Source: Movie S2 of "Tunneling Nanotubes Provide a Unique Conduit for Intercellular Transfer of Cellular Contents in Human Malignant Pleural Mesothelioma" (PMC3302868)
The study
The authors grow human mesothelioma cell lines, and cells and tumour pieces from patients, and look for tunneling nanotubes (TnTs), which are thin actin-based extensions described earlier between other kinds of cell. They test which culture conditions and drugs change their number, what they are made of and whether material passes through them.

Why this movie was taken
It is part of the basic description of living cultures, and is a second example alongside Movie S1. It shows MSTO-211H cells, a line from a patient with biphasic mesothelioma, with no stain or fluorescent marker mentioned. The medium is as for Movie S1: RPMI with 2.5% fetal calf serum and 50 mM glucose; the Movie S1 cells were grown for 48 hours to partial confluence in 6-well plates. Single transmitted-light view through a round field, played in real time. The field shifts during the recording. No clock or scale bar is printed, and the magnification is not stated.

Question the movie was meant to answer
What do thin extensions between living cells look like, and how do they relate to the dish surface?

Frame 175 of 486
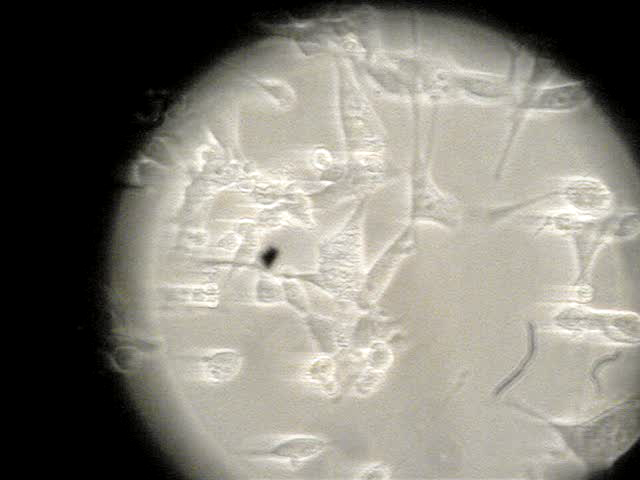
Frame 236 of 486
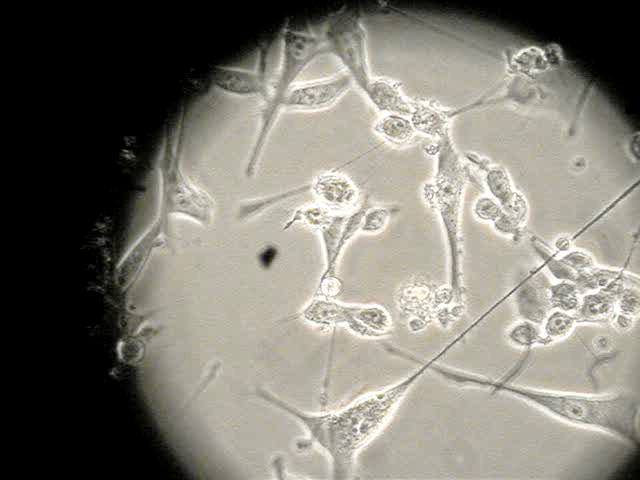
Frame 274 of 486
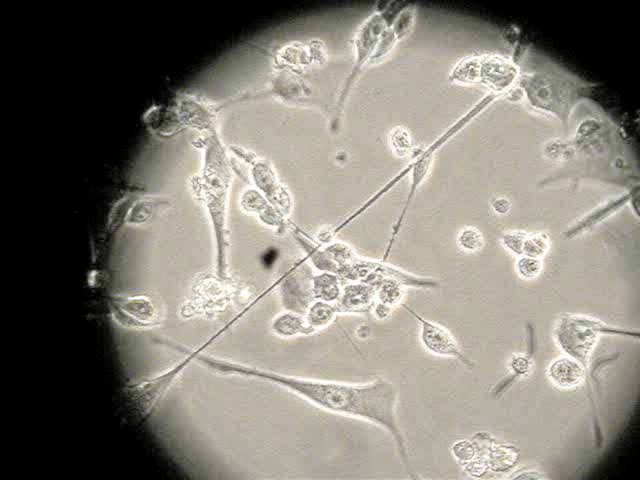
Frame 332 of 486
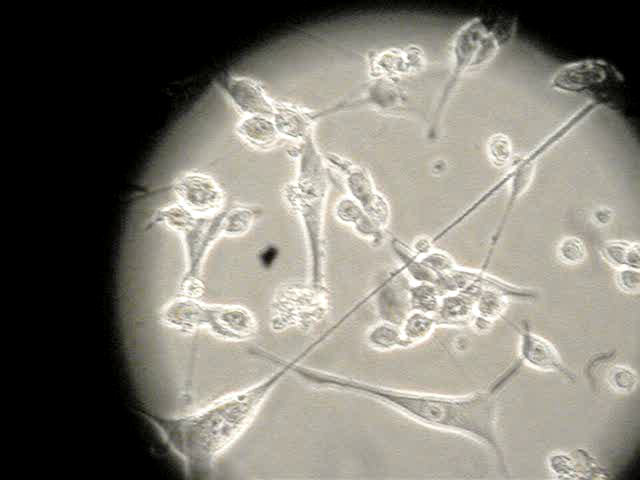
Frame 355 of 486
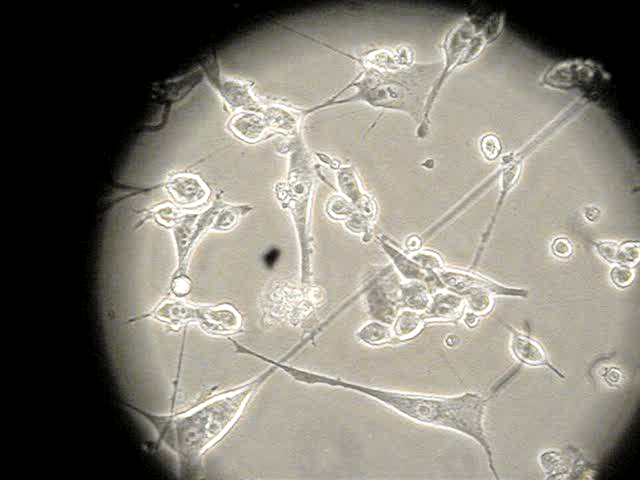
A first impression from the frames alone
The bridge rings at a rate that fits medium sloshing in a six-well plate, making it a passive flow sensor. Seen: after each large sweep the bridge's middle bows by up to about twice its width. It crosses to the other side and returns about every ten frames with shrinking swings, while its ends and low-lying processes stay put. The granular mass swings at a similar rhythm. Established: a micron-scale thread in water is overdamped and should not ring by itself. Inference: the driver is a surface wave in the well. The simple shallow-water slosh formula for a well about 35 mm wide with 2-3 mm of medium (assumed depth) gives roughly 2.3-2.8 Hz, or about ten to thirteen frames if playback is near 30 frames per second (also assumed). The accidental shaking therefore separates suspended from attached threads without any label.

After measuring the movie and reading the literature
Cell bridges sway as if medium sloshes
After quick sideways moves of the dish, a hanging cell bridge and loosely held cell clumps sway at nearly one rhythm that dies away while attached cells stay put, probably because the liquid sloshes, though the liquid itself was never tracked.

The liquid was never tracked, so slosh remains an inference. There are no beads, and the passages read give no depth, frame rate or well comparison. I did test whether the plate itself rocks, with an unclear result: substrate position contains a 0.07-1.6 px term near this rhythm, depending on sweep and window.

The motion is real. Every third frame is a copy, so I fitted unique frames after registration on attached cells. In Movie S2, five of five sweeps with enough frames show damped swinging. The bridge's periods are 10.4-11.7 file frames and the granular mass's are 10.3-10.8. Two shorter records could not be fitted. The mass lags the bridge by about two frames in three of three sweeps measured. Attached cells mostly vary by 0.04-0.3 px and do not follow consistently. Clear-frame bowing is under one line width, less than reported, and the measured end moves at almost half the middle value.

Movie S1 supports this with limits. Two loose round cells give 10.3-11.8 frames in ten of ten fits across five sweeps. The bead on that movie's bridge fits in only two of five. The repeat is therefore strong for loose cells and weaker for the second bridge. A vertical stop showed no visible ringing, but lasted only seven frames.

Different objects keeping nearly one period point to a driver outside them, and the lag argues against a camera or parallax effect. Moving medium is the likely immediate driver. The mass swings about ten pixels, more than the measured plate terms, which suggests amplification by the liquid. That is an inference. The six-well slosh formula fits 2-3 mm of medium for frame rates of 24-30 per second, but so wide a range makes the fit weak. Decay is two to six times faster than simple bottom friction, which counts against the plainest version. Plate rocking or another liquid mode could contribute.

The basic fact is known. The source paper says nanotubes oscillate upon movement of culture plates and cites these movies as its demonstration of non-adherence. The nearest other paper opened, PMC4215694, repeats it and contrasts invadopodia. Left as new are the measured rhythm and decay, its sharing with loose cells, and the phase lag, in one bridge and one mass in S2 and two loose cells in S1. Since loose cells sway too, swaying shows weak attachment, not nanotube identity. I rate this a sound quantitative footnote, with a probable but untested mechanism.

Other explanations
1. Plate, stage or hand rocks near this rhythm and drives the fluid: about 0.2 as the source of the rhythm. Test run: a damped 10.7-frame term in raw substrate x is 0.07 px in the 257 sweep but 1.4-1.6 px when early frames are dropped; 1.3 falling to 0.27 px in the 295 sweep; 1.5 falling to 0.69 px in the 446 sweep. It depends on the window while the bridge fit strengthens (fraction up to 0.96-0.97). So it is not a clean plate rhythm, but rocking is not excluded. Against it as sole cause: the mass swings about 10 px or more at first, exceeding these plate terms, so passive fluid lag without amplification would not suffice (inference).
2. Different liquid mode or meniscus-shaped wave: about 0.15; could explain fast decay; not separable here.
3. Bridge's own elastic ringing: about 0.02; overdamped at this scale (established), and loose cells share the period.
4. Camera, rolling shutter, parallax or registration error: about 0.02; attached controls do not follow, the mass deforms, and there is a lag.
5. Duplicate frames: rejected; they repeat every 3 frames and were removed.
6. Active cell contraction: about 0.01; locked to sweep ends, absent in two still periods.

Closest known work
PMC4215694 (opened), nearest besides the source: nanotubes 'may oscillate' upon movement of the culture plate, and other structures such as invadopodia do not. Same: suspended-versus-attached use. Differs: no measurement, loose-cell comparison, or liquid driver. Left as new: the period, decay, shared rhythm and phase lag.
PMC3302868 (opened): the source; same qualitative oscillation.
PMC10952219 (opened): well size, depth, resonance and shear in orbitally shaken wells; forced motion, no nanotubes.
PMC7174938 (opened): nanotube imaging guidelines; calls 3D confocal imaging the only evidence of hovering; no motion test in passages read.
PMC5455910, PMC5614596, PMC3555858, PMC9806176: search openings only; hovering nanotubes, orbital shear, cilia bending, urothelial nanotubes.

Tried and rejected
Translation-only registration left 1-4 px distortion; replaced by affine. Mass patch matching failed because it deforms; centroid used. S1 bridge profiles past the lower end matched badly. S1 bead fits after sweeps 38, 70 and 430 missed the rhythm or were unreliable. Sweeps ending near 205 and 226 were first mis-mapped (match 0.24), then redone with local landmarks. The lower-right mass was out of frame. A plate-rocking test gave window-dependent, inconclusive results, so my earlier statement that the plate clearly does not ring is withdrawn.

